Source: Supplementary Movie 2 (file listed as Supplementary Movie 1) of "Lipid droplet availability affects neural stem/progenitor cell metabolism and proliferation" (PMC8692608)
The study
The authors examine lipid droplets, the organelles that store neutral lipids, in adult mouse neural stem/progenitor cells (NSPCs), and test how they relate to cell behaviour.

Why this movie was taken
It belongs to the time-lapse experiments in which dividing cells and their daughters are followed individually. NSPCs from the subventricular zone stably express PLIN2 (a lipid droplet coat protein) fused to GFP, so green reports lipid droplets. They are adherent, on a coated surface, in proliferation medium, with no drug. Four side-by-side panels show the same field: phase, GFP, merge, and merge without tracks; small coloured marks in the first three are manual cell tracks. Images every 7 min; the printed clock appears to be h:min, from 00:00 to 22:59. The scale bar appears to read 50 µm.

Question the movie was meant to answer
How is the PLIN2-GFP signal distributed between the two daughters of a dividing cell, and when does each daughter divide next?

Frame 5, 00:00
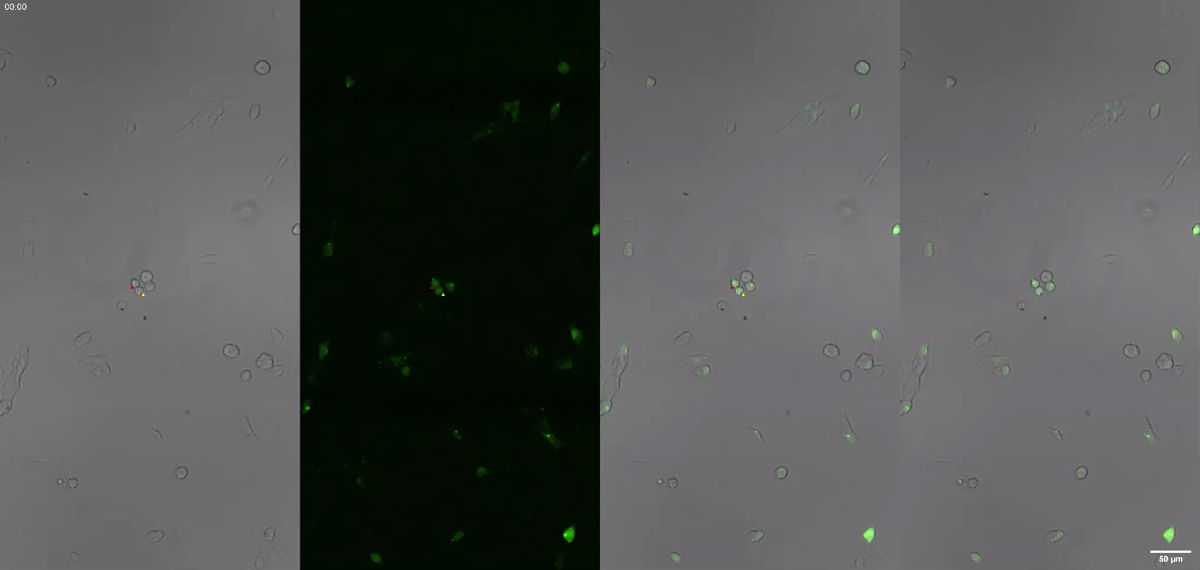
These are adult mouse subventricular-zone stem/progenitor cells, kept cycling by proliferation medium. They store fatty acids as triglycerides and sterol esters in lipid droplets, which can later supply fuel, membrane lipid or signalling molecules. PLIN2 coats the droplets and limits access by lipases. In other cells, PLIN2 without a droplet to bind is largely degraded, so PLIN2-GFP roughly follows droplet load, although an overexpressed fusion can also leave a cytosolic pool. Droplets have no known dedicated segregation machinery like the spindle, so daughters could inherit unequal shares simply by where droplets lie at cleavage. The experiment asks whether such a difference accompanies a different time to the next division.

At the start, the population is mixed: some cells are spread and elongated on the substrate, others round, which could mean mitosis, recent division or weak attachment. PLIN2-GFP varies widely, from barely detectable to very bright, reflecting droplet content, transgene expression and cell thickness together. In the central cluster, the two tracked cells are small, round and touching, as expected of newly born sisters, though their division is not seen here. Both carry similar, mostly diffuse signal, with a brighter spot at the edge of one, probably clustered droplets. Any difference between them is slight so far.

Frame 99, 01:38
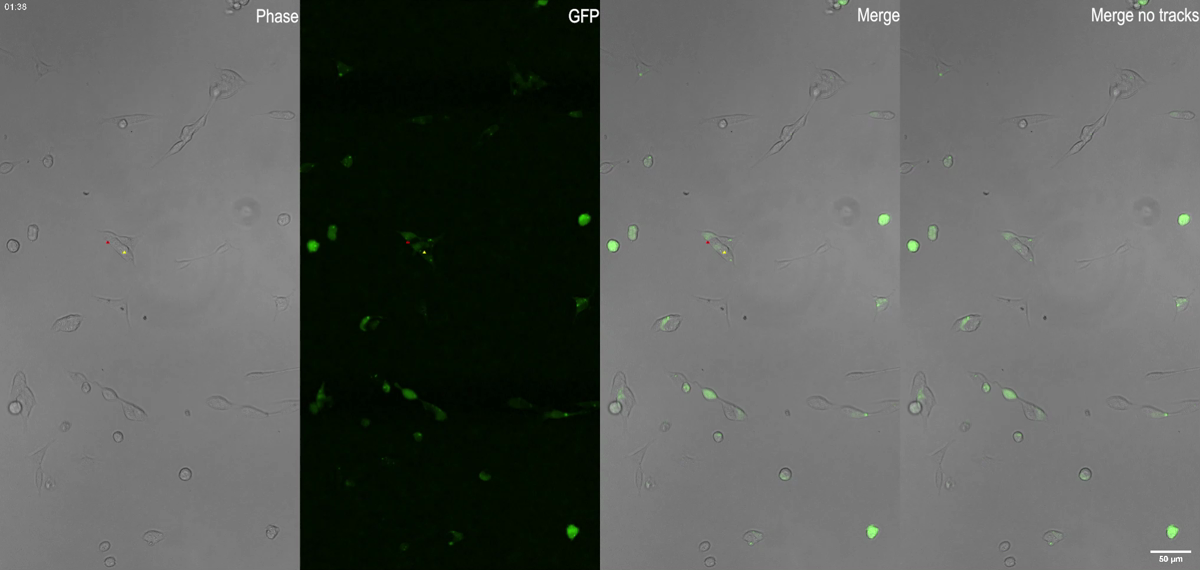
The two daughters have left the rounded state and re-spread, as cells do when they rebuild adhesions after mitosis. They are elongated by 00:35, draw back into compact round bodies at 00:56, and are spread again by 01:24, so adhesion is still unstable. Still side by side, they migrate meanwhile, ending roughly 60 µm from their starting point by 01:38. Integrin adhesions and Rac-driven actin protrusion probably power spreading and travel. Neighbours also shift and change shape, so this is a generally motile population.

The authors' label, shown while the clock still reads 00:00, identifies the pair as daughters receiving >60% and <40% of the PLIN2-GFP signal, so the split they measured was present at the start and is larger than it looks by eye. Such a split needs no active sorting; droplets clustered off-centre at cleavage would suffice. Both daughters keep diffuse signal, with small bright puncta in the group, probably droplets, so the smaller share is not an empty store. A third, punctum-bearing cell that lay beside them at 00:00 joins the group. The inequality is hard to judge by eye now, because spreading thins the cells and they overlap. Neither daughter divides here, which is expected if both are early in a new cycle.

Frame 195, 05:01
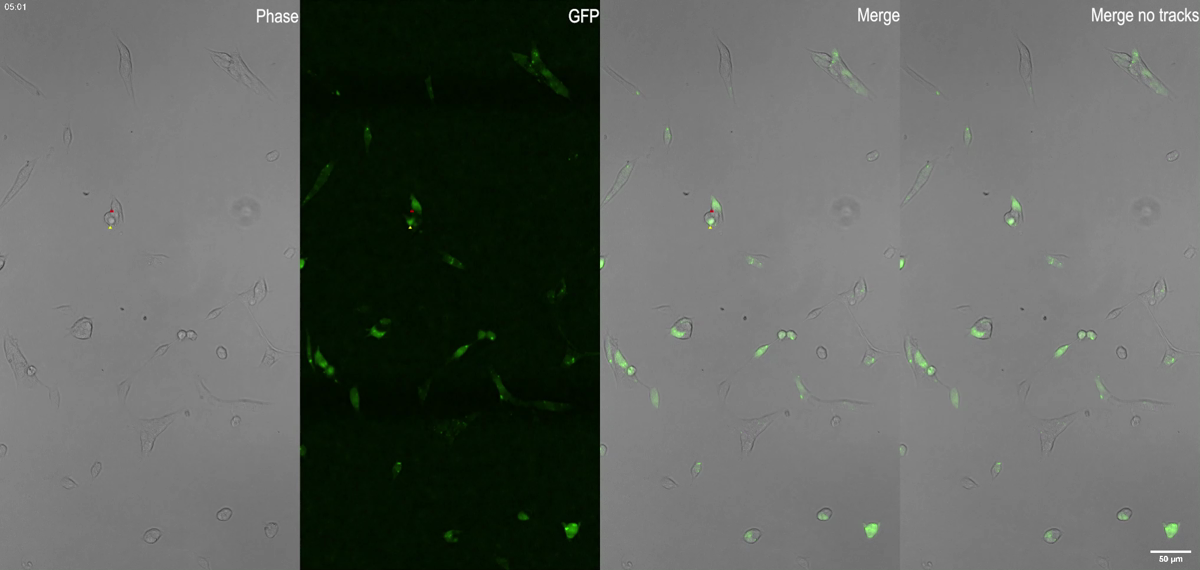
The two daughters stay in interphase, repeatedly remodelling their shape while remaining close together. A slender cell with bright puncta draws out of their cluster from 01:52 and stays tied to it by a thin process until about 03:37; it is probably the third cell that lay beside them at 00:00, leaving rather than passing. A small round body against the pair is doubled at 02:06-02:13, which could be a neighbour dividing or blebbing. In this crowd, which body is which rests on the authors' tracks. By 04:26 the pair is drawn out, and by 05:01 it is compact again, with one member rounded. This alternation probably reflects cycles of actin protrusion and myosin-driven retraction; with no cleavage visible in the tracked cells, the rounding need not be mitotic.

By 05:01 the rounded daughter holds a compact, bright PLIN2-GFP focus. Droplets may have gathered there, since in other cells they move along microtubules, but a contracted cell is also thicker, and the whole field looks brighter, so this is not evidence of new lipid storage.

Lower down, a neighbour probably divides: one end of an elongated group rounds by 04:47, is a single sphere at 04:54, and is two small touching bodies at 05:01. Their diffuse signal is similar, but the brightest punctum lies in only one, as expected if droplets fall to whichever side they occupy at cleavage. Nearby, a large round cell keeps its signal in a crescent, probably cytoplasm displaced by a vacuole or nucleus.

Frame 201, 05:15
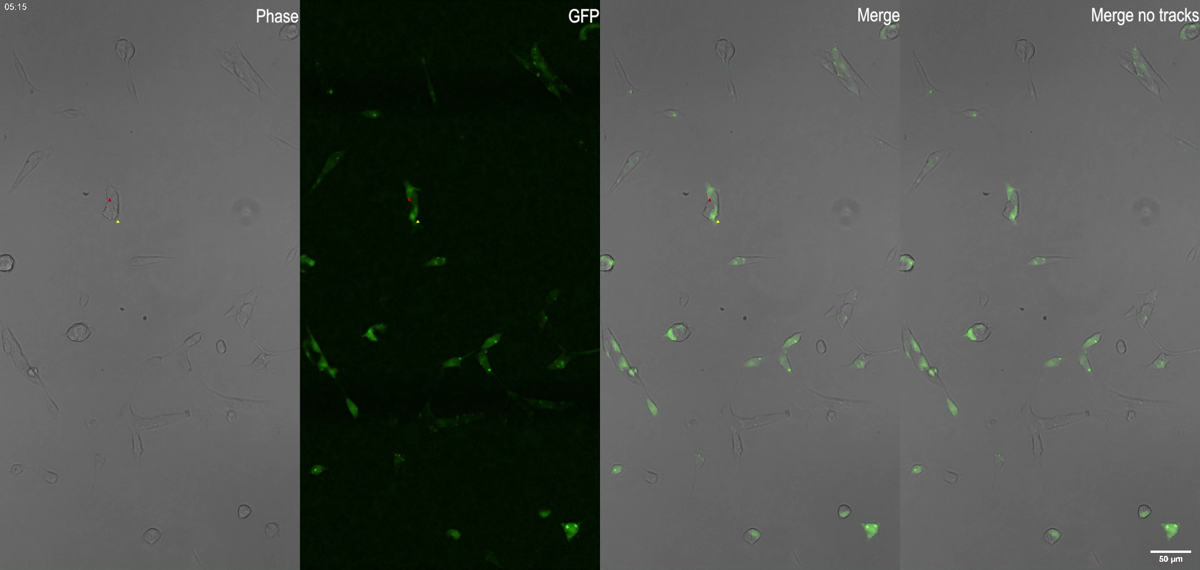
The tracked daughters remain in interphase and keep reshaping: the member that was rounded at 05:01 stretches out by 05:15, still against its sister. With no cleavage, this quick reversal strengthens the view that the rounding was contraction rather than mitosis. Its compact PLIN2-GFP focus becomes more elongated and less intense as the cell extends, fitting thinning and rearrangement of existing droplets; lipolysis is not needed, especially as the whole field is dimmer again.

The lower round pair now elongates together, the same post-mitotic re-spreading the tracked sisters showed, which supports their being newborn. A separate neighbour carrying a bright punctum, probably clustered droplets, moves some 30 µm up to them, trailing a thin process, so the V-shaped group at 05:15 is probably this migrant plus the pair, not two sisters parting. Its punctum travels with it, as expected for droplets held in moving cytoplasm.

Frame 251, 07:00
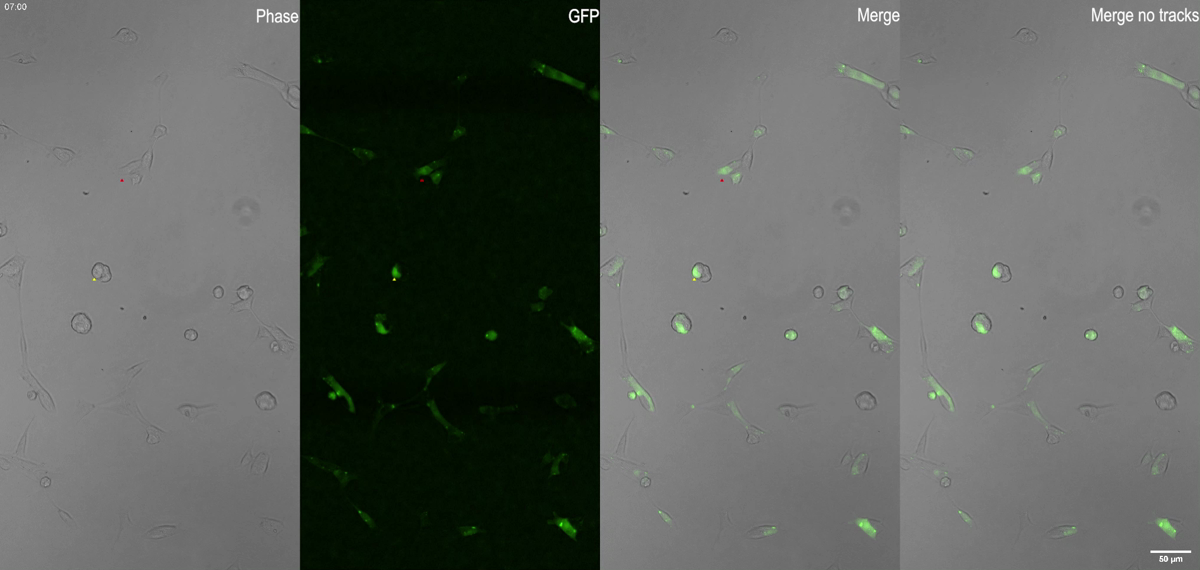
The two sisters have now separated. From 05:15 to 05:43 they draw apart into two bodies joined by a thin process; by 06:18 no link is visible, and by 07:00 they are roughly 120 µm apart. With no cleavage furrow and hours of interphase behind them, this strand is probably a stretched contact or trailing process, not cytokinesis. Each daughter now meets different neighbours: a slender cell, probably one migrant, climbs from below the pair, passes the lower sister and reaches the upper one by 07:00, covering about 2 µm/min.

Both sisters contract. The upper one is round from 06:25 to 06:53 and has spread again by 07:00, while the lower one has rounded by 06:39 and stays so at 07:00, its PLIN2-GFP packed against one side of a clear region. This resembles the nearby round cell's crescent, and the upper sister's crescent disappears on spreading, so it probably reflects displaced cytoplasm, perhaps by a transient bleb, vacuole or the nucleus. It is not evidence of droplet synthesis. Neither daughter has divided yet.

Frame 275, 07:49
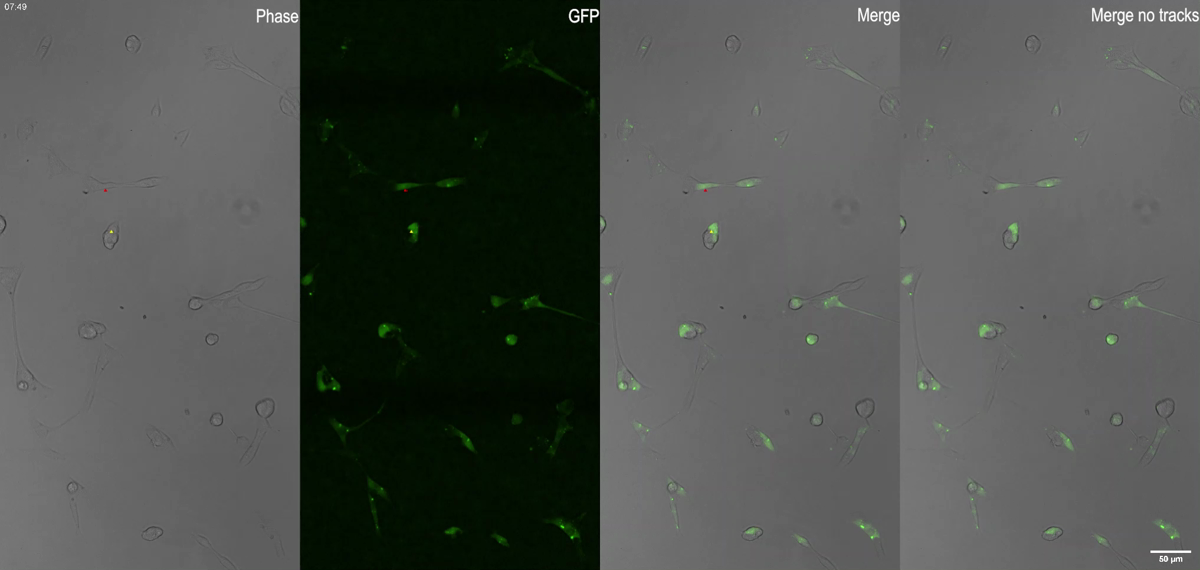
Neither sister divides; they migrate independently, and the gap between them shrinks from about 120 to 50 µm. The lower sister does most of this, moving some 50 µm toward the other, mainly after 07:21, while still largely rounded. It may be crawling by contraction and blebbing rather than by a broad lamellipodium. The upper sister stays spread, and lines up end to end with a similarly bright cell, probably the migrant that reached it earlier.

In the lower sister, the PLIN2-GFP crescent shifts around the clear region between frames; the round neighbour's signal repositions too, briefly forming a ring at 07:14. Such rapid changes favour mobile cytoplasm, perhaps circulating blebs or a shifting vacuole, over changing lipid stores.

Below, elongated cells stay joined to a dim third cell by thin processes until 07:28, then part as it moves up to the round neighbour. That supports reading the sisters' earlier strand as a stretched process, not cytokinesis.

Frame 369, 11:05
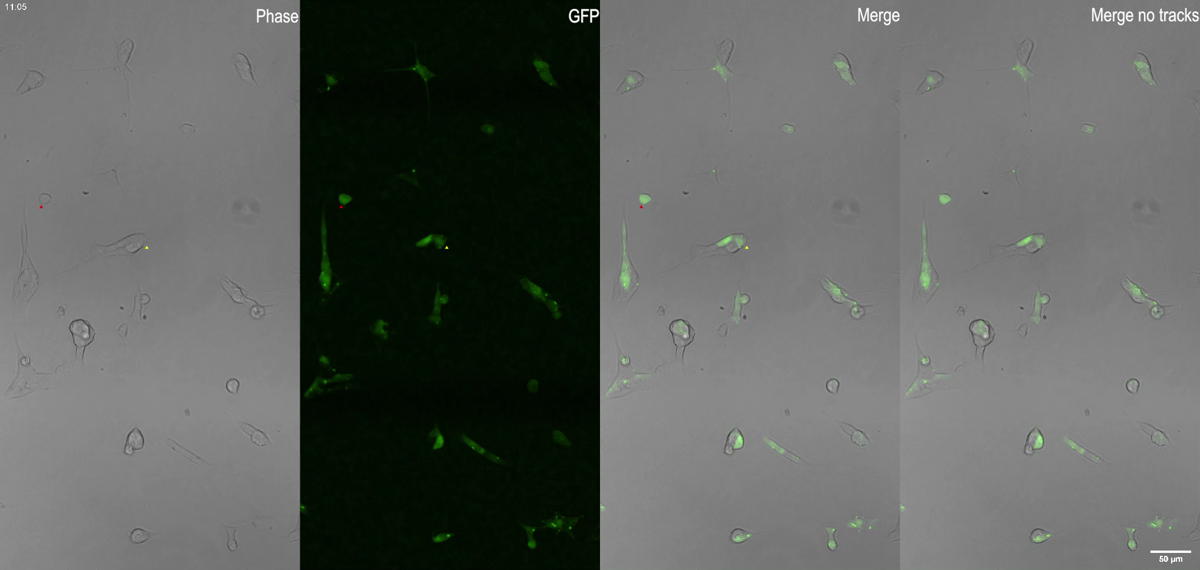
Neither sister has clearly divided after 11 hours, but they now behave differently. The upper sister roams: it travels up among other cells by 09:27, briefly joins neighbours by thin processes, then comes back down alone, leaving it about 140 µm from its sister. Its contacts are transient. Its PLIN2-GFP looks dim when it spreads at 09:27 and brighter once compact, from 10:16 on, as expected from changing thickness without any change in lipid store. It is small and round at 11:05, which could be early mitotic rounding but equally another brief contraction, since it has rounded and lengthened again several times since 10:16.

The lower sister stays within roughly 50 µm, alternating between stretching and rounding, and its crescent returns at 09:27. A second labelled body beside it at 09:55 is a neighbour, not a new daughter: a spindle-shaped cell approaches from below between 08:38 and 09:41, reaches the sister at about 09:48, and lies side by side with it by 10:30. Their overlap makes the sister's own signal hard to judge.

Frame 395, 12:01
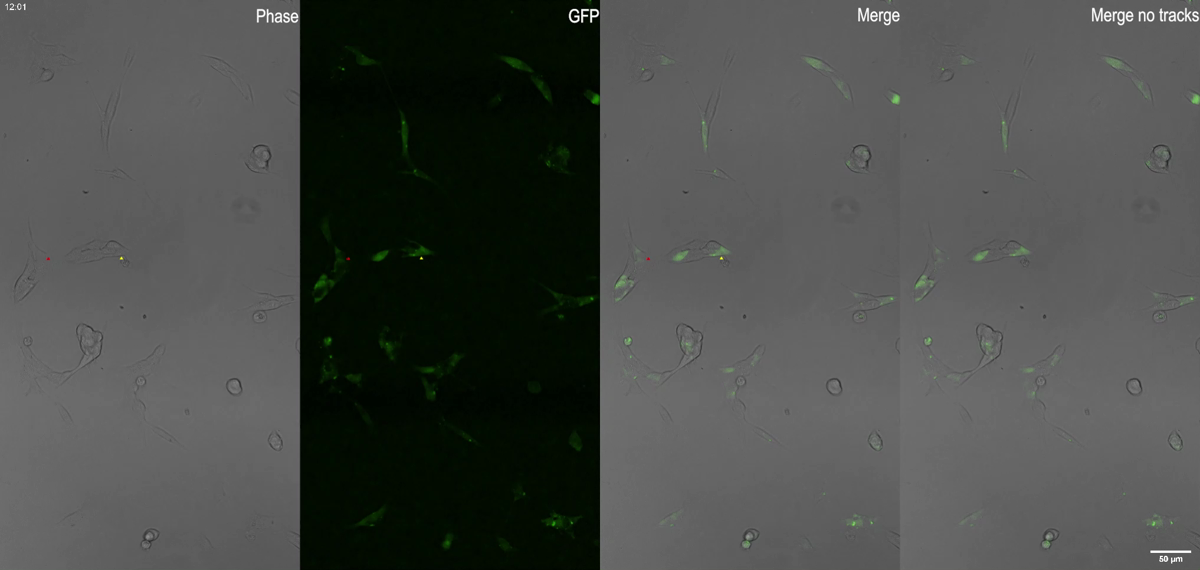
Neither sister has clearly divided by 12:01. The upper one's rounding at 11:05 was a brief contraction rather than mitosis: it is spread by 11:12 and spindle-shaped by 11:19, contracts again at 11:40, then stretches among dim neighbours beside it. It moves about 60 µm down, which, with the lower sister's smaller shift, narrows their separation to roughly 85 µm. Its PLIN2-GFP again looks bright when compact and dim when spread, so a change in lipid store need not be invoked.

The lower sister's group stays compact from 11:12 to 11:40, with signal around a clear region, then stretches by 11:54. At 12:01 two labelled bodies lie end to end. Because two bodies were already present at 10:30, this is probably the overlapping neighbour pulling away; no furrow is seen, but the overlap keeps division from being excluded.

Near the bottom, a cell that was round at 11:33-11:54 has two lobes at 12:01, possibly cleavage, possibly a large bleb.

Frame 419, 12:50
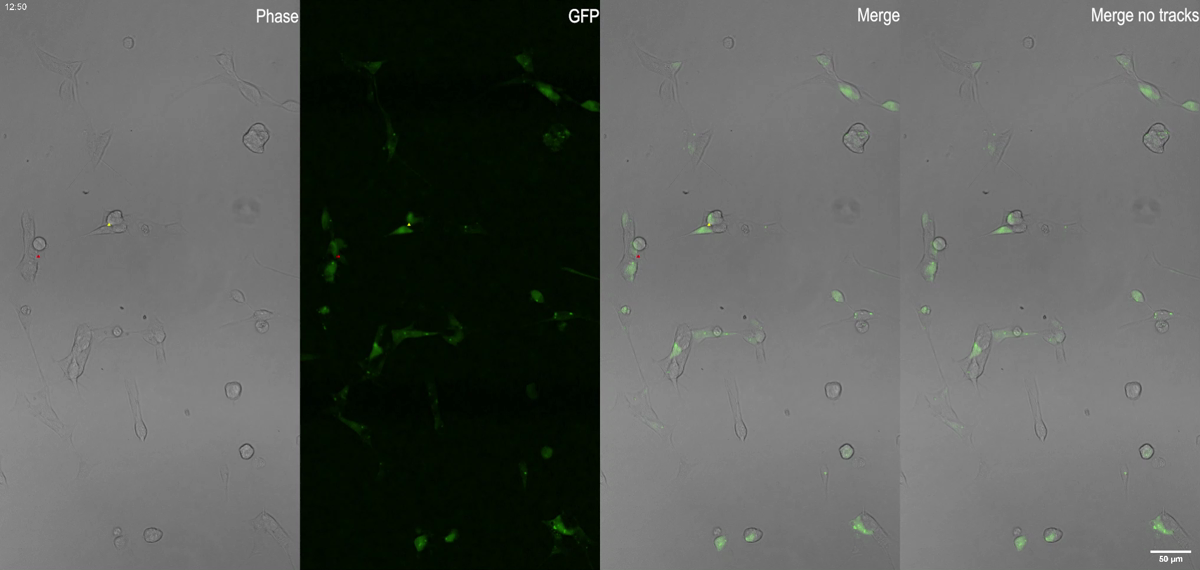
Neither sister visibly divides, but one rounds up, which could mean mitotic entry or another contraction. The formerly lower sister rounds by 12:22 and stays compact to 12:50, moving some 40 µm upward with an elongated labelled neighbour still attached. Its PLIN2-GFP sits beside a clear region and the outline turns angular, which fits the earlier displaced-cytoplasm behaviour better than a smooth mitotic sphere, though mitosis remains possible.

Near the roaming sister, a cell extends toward that neighbour at 12:36, then is replaced by a smooth, evenly but dimly labelled sphere at 12:43 and 12:50. The authors' track stays on spread cells beside it, so the sphere is probably a neighbour, and its smoothness makes it a mitotic candidate; crowding leaves some doubt. Cleavage, or quick re-spreading as after 11:05, would tell the two readings apart. Separation stays near 90 µm, and nothing indicates a changed lipid store.

Near the bottom, the two-lobed cell shows one labelled body by 12:22, but several overlapping outlines persist in phase until 12:36 before it becomes a single oval at 12:43. Blebbing or an overlapping unlabelled cell explains this better than cleavage. The second body there at 12:50 is probably a labelled migrant that approached from the side, not a daughter.

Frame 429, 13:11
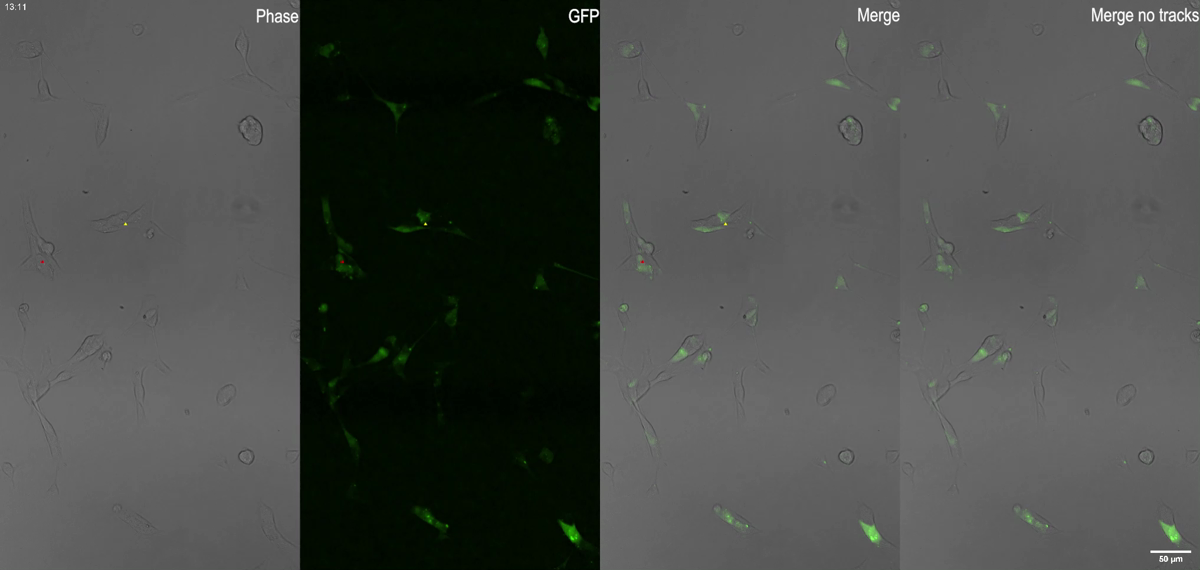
Neither sister has divided: the one that had rounded beside its elongated neighbour spreads again by 12:57 and is flat and drawn out by 13:11. This was the quick re-spreading that would favour contraction. A cell in mitosis would normally stay round until it cleaved, and the two labelled bodies here were already present at 12:50. Its PLIN2-GFP crescent gives way to signal spread through the flattened body, again fitting displaced cytoplasm more than a change in lipid store.

The smooth sphere beside the roaming sister's track probably does divide: it lengthens at 12:57 and is two small, touching round bodies at 13:04, each with dim, similar signal, and by 13:11 they are starting to flatten. The track follows a spread cell next to them, with small puncta, probably droplets, and an irregular, protruding margin, so this is a neighbour's division rather than the sister's. The sisters are now roughly 110 µm apart.

Below them, a labelled cell stretched between neighbours releases one end by 12:57 and shortens toward the other, leaving a thin trailing process. Near the bottom, the two labelled bodies meet and then share one elongated outline by 13:11, probably by overlapping, which further argues against their being separating daughters.

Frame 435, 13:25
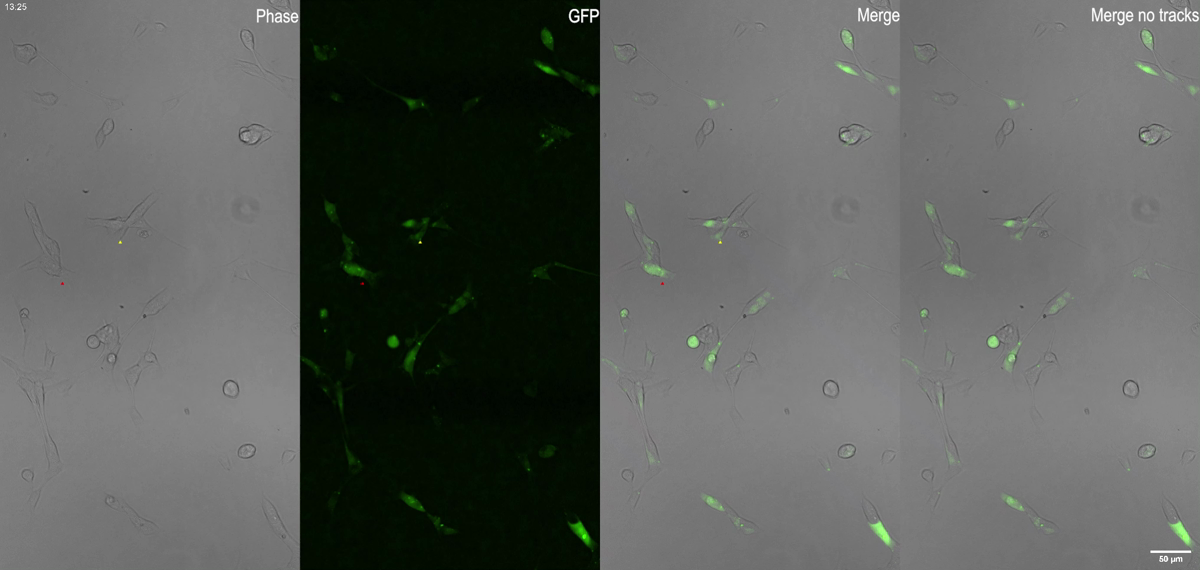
Neither sister has divided by 13:25. Both stay spread, which fits interphase and continues to argue that the earlier rounding was contraction. The roaming sister slides among slender neighbours that cross by 13:25; its track moves about 35 µm, largely along the group, narrowing the separation from its sister to roughly 85 µm. Beside it, the newly divided neighbour's small round bodies flatten into the elongated group, the re-spreading expected after mitosis. The brighter PLIN2-GFP here does not indicate new storage, since signal rises across the field at 13:25.

Below them, a tapered labelled cell withdraws its thin process by 13:18 and becomes a smooth, evenly labelled sphere, still round at 13:25. Cortical actomyosin tension probably drives this. It is a candidate for mitotic entry, but may be another contraction; cleavage or re-spreading would decide.

Near the bottom, the two bodies sharing one outline draw apart by 13:25, one brighter than the other. Having met earlier, they are probably overlapping migrants separating, not daughters.

